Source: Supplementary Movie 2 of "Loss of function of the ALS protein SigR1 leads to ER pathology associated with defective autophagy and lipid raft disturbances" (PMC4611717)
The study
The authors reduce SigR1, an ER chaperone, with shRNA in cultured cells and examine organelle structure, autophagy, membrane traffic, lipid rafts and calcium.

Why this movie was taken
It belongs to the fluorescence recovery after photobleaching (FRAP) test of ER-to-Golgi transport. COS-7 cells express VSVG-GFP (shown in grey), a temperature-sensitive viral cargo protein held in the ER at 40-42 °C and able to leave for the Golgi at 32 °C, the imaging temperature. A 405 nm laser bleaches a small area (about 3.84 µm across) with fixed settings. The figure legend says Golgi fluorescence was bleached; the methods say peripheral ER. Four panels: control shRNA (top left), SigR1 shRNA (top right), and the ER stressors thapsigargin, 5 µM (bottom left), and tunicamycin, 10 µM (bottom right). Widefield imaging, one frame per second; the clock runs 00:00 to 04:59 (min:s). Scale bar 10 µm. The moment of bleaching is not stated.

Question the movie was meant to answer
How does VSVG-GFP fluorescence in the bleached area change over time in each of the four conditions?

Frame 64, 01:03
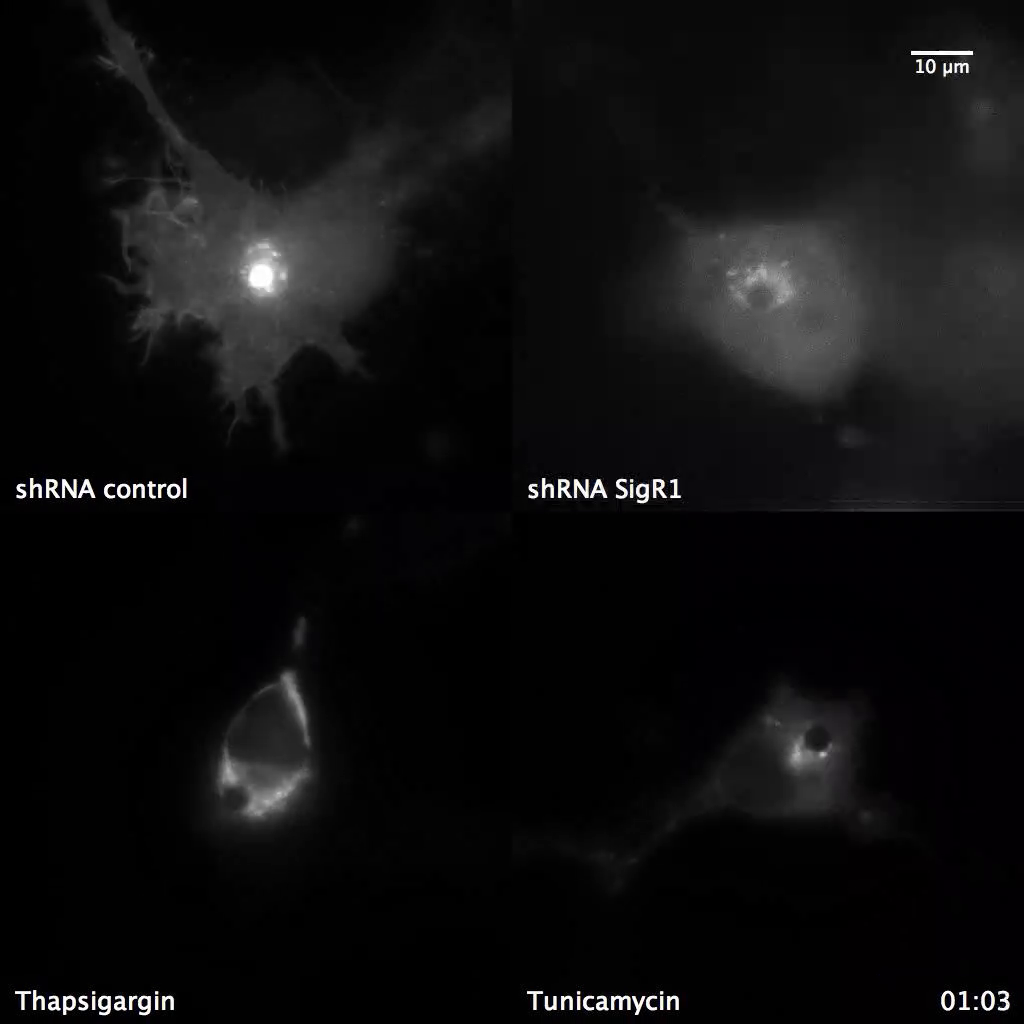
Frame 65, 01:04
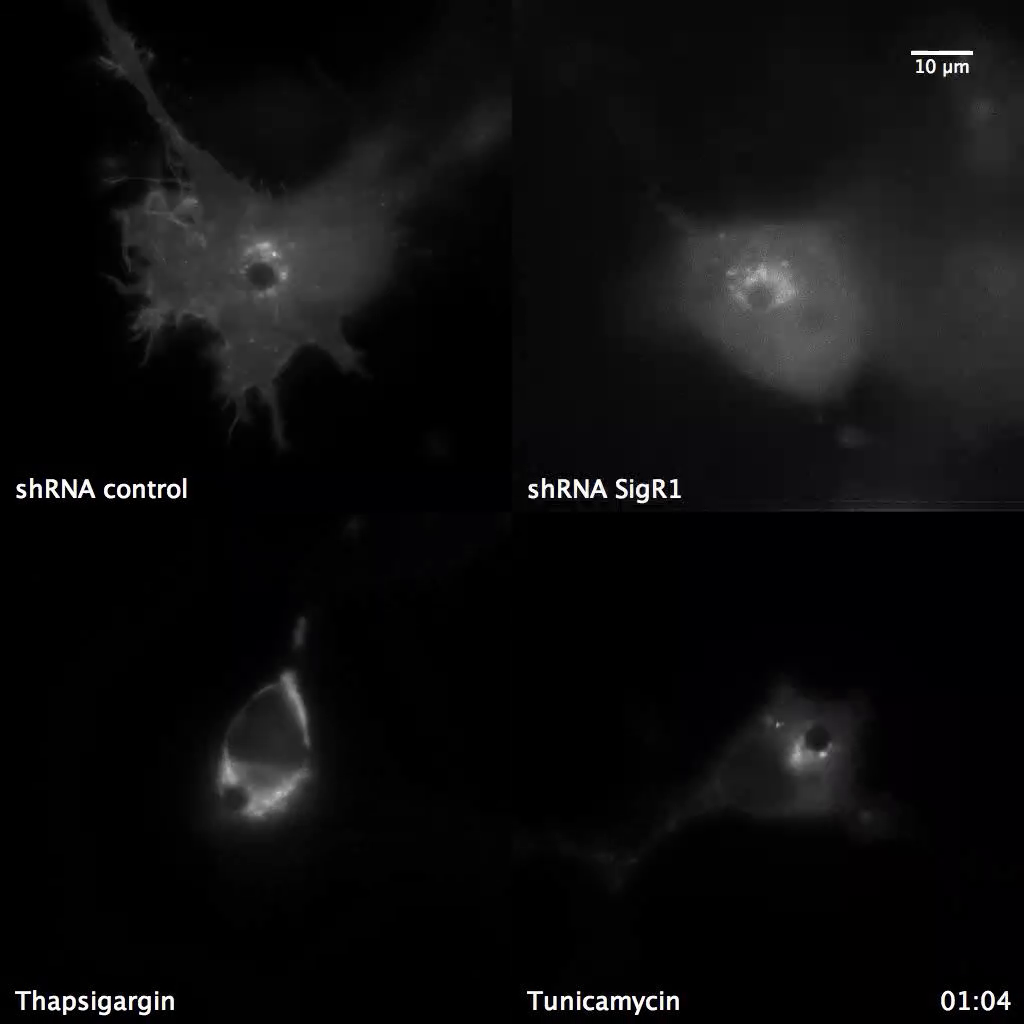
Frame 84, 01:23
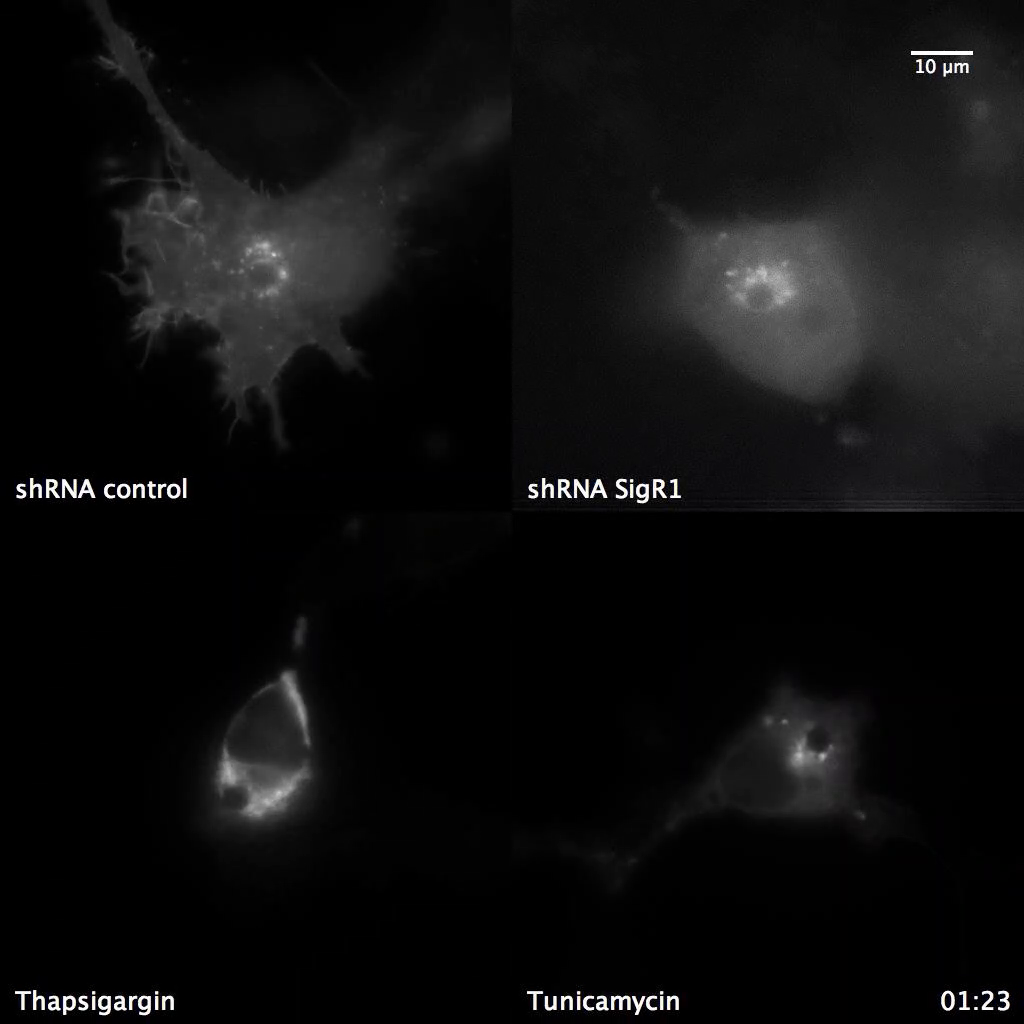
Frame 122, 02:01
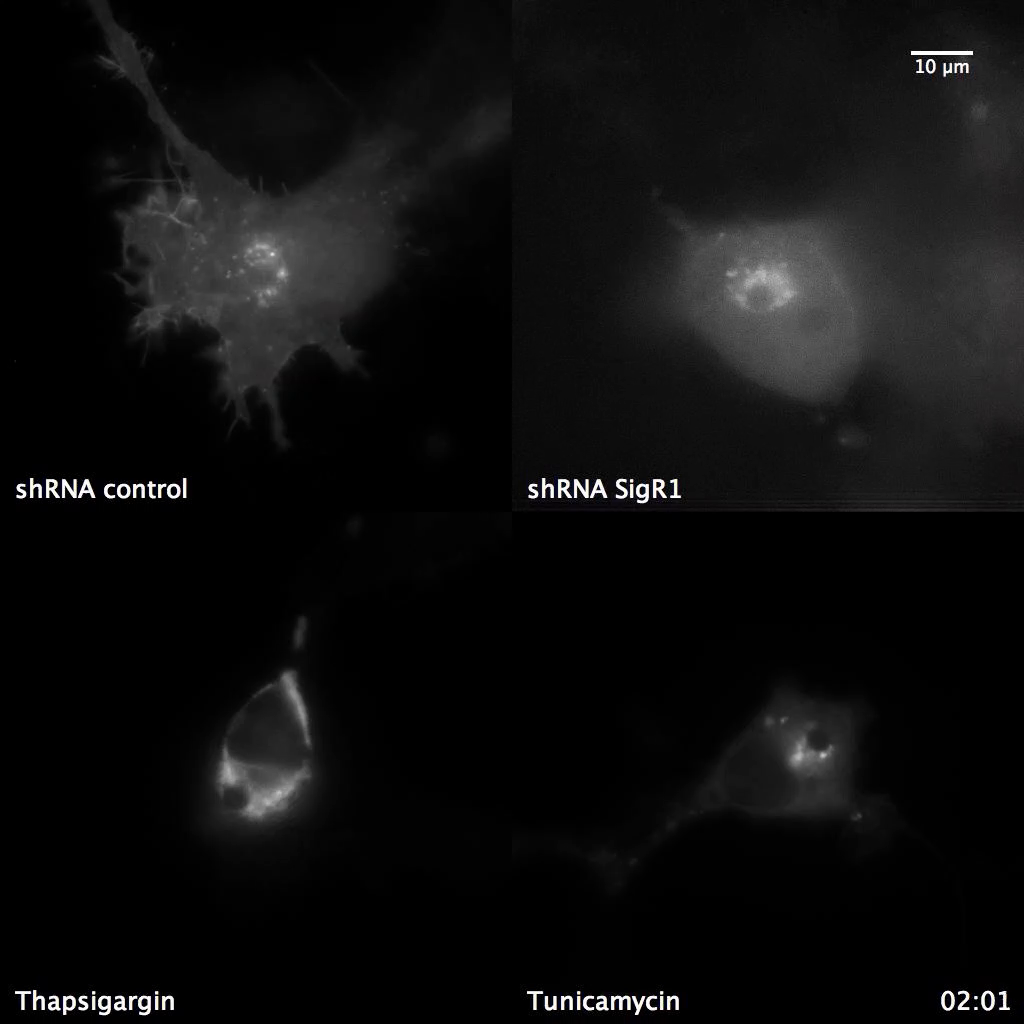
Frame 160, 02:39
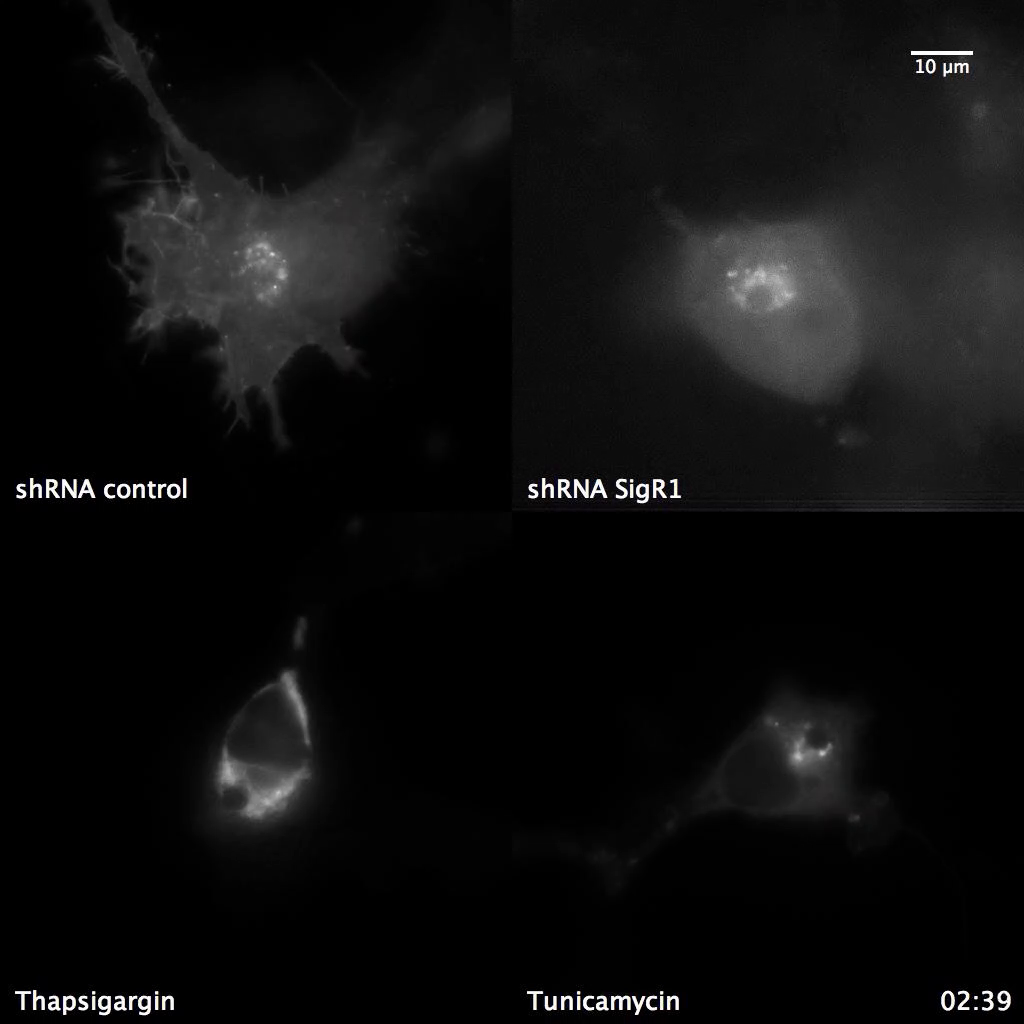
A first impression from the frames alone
Most of the control versus SigR1 gap arises in the first 20 seconds, when diffuse signal returns. Frames: by the summary's corrected values, the control regains about 25% of its loss by 01:23 and the SigR1-depleted cell about 9%, a 16-point gap. From then to 04:59 they gain about 34 and 26 points, adding only about 8 more. The control's early gain is a diffuse veil; bright Golgi puncta enter the hole only from about 04:15. Inference: the main difference may lie in cargo diffusing through ER or surface membrane, or in how much of that pool lies above and below the target, rather than in carrier delivery to the Golgi. Relative to signal still missing, the SigR1-depleted cell also remains slower later (roughly 29% versus 45%), so a transport defect is not excluded. A change in membrane mobility would be interesting because the study also examines lipid rafts and SigR1 is an ER-membrane chaperone.

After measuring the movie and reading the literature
Early recovery gap is not SigR1-specific
After bleaching, one SigR1-depleted cell lagged one control cell from the first seconds, but a second control cell started about as slowly and the paper's averaged curves put only about a third of the gap in the first 20 seconds, so the early difference does not point to a membrane-diffusion defect.

The decisive tests, VSVG diffusion measured separately in ER and surface membrane, recovery with ER export blocked, and raw curves from many cells, cannot be run here. What follows concerns one cell per condition plus the paper's plotted means.

VSVG-GFP sits in ER, Golgi and cell surface at once, and a widefield bleach aimed at the Golgi also hits what lies above and below. The first reader proposed that most of the control-SigR1 gap arises within 20 s, as diffuse signal returns, and so may reflect membrane mobility and not delivery.

Part of this is seen. The control hole first fills without visible structure, and at 20 s the control has regained 21-29% of its loss against 9-13% in the SigR1 cell. But this is 38-60% of the final gap, above half in 21 of 64 analysis settings: about half, not most. Structure enters the control hole from about 02:30, not 04:15. The late phase is also weaker in the SigR1 cell.

My first argument, that the SigR1 curve is the control curve halved throughout, holds only if time starts at the first clean frame. Starting 1-3 s later, the ratio begins near 0.3 and rises to about 0.5. The two cells alone therefore leave room for a weaker early phase.

The stronger evidence comes from other controls. One VSVG-only cell in Movie 3 regains 7-12% by 20 s, within about 4 points of the SigR1 cell either way, then leads it in all 64 settings by 229 s. In Fig. 4b, by my reading, about a third of the control-SigR1 gap is present at 20 s, the SigR1/control ratio is no lower early (about 0.69) than late (about 0.6), and the VSVG-only mean starts at or below SigR1 before overtaking it at 120-150 s. SigR1 differs from both controls only in the later phase.

Why the shRNA-control cell starts fast is untested. Its hole is the only one of five below the 10th percentile of its surroundings, which fits a depleted diffuse pool; but two drug-treated holes are below their median and show no fast phase, so I do not claim this cause. Those cells also make photoswitching unlikely.

The nearest papers are the source itself and the E102Q follow-up, which uses the same test. Left as new is only a re-reading of plotted data. Whether late refilling is ER-to-Golgi delivery or exchange from unbleached Golgi remains open.

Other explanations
Not mutually exclusive with the best explanation.
1. Lower VSVG mobility in ER or surface membrane after SigR1 loss (first reader), about 10%. For: early signal is diffuse; early ratio is lower than late with time zero 1-3 s later. Against: VSVG-only cell and its population mean start as slowly or more slowly; fast rate not lower; population early ratio is not lower. Diffusion itself untested.
2. Reduced ER-to-Golgi delivery, the authors' view, as a contributor, about 40%. For: slow phase weaker in SigR1 than in both controls, in the cells and in Fig. 4b. Against: a partial Golgi bleach cannot separate delivery from exchange with unbleached Golgi.
3. Display, compression, saturation or time-zero artefact as the main cause, about 10%. For: checks. Against: a control-SigR1 gap in all 64 settings and in Fig. 4b.
4. GFP photoswitching as the fast phase, under 5%. Against: thapsigargin 0-1% and tunicamycin 2-4% at 20 s.

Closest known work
Nearest: PMC4611717 (source, opened): same cells and curves. Next: PMC5596426 (opened): same COS-7 VSVG-GFP FRAP by the same type of setup, with SigR1 E102Q mutant expression lowering recovery and mobile fraction; no phase separation in the passages retrieved. PMC7603030 (opened): synchronised-release ER-to-Golgi assay in HeLa with a VSVG transmembrane cargo; no SigR1. PMC4446327 (opened): FRAP scaling must be applied consistently or results err. PMC10221041 (opened): plasma-membrane FRAP review. PMC4169462 (opened): photoswitching in FRAP. PMC4257002 (opened by keyword, no match): its abstract reports delayed ER-to-Golgi transport after huntingtin knockdown.
Left as new: only the single-cell split of the recovery into early and late parts, a re-reading of plotted data. No VSVG diffusion measurement after SigR1 loss was found in the searches.

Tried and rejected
Scaling-only claim (ratio constant from 5 s): held for zero at the first clean frame, failed for zero 1-3 s later; withdrawn as a main argument. Geometry claim (only control below surroundings): holds at the 10th percentile (1 of 5), fails at the median (3 of 5); reduced to untested. VSVG-only 'slower than SigR1 at 20 s': 16 of 16 settings at one time zero, 6 of 48 at others; restated as 'about equal'. Alternative fits: in the two-exponential fit too, the fast rate is not lower in SigR1 (0.073 control, 0.103 SigR1). In the VSVG-only cell a fast phase is not resolved (0.015 per s). Tunicamycin target 47% saturated, used only qualitatively. No repeated frames (minimum frame difference 0.10). A check failed on an import.

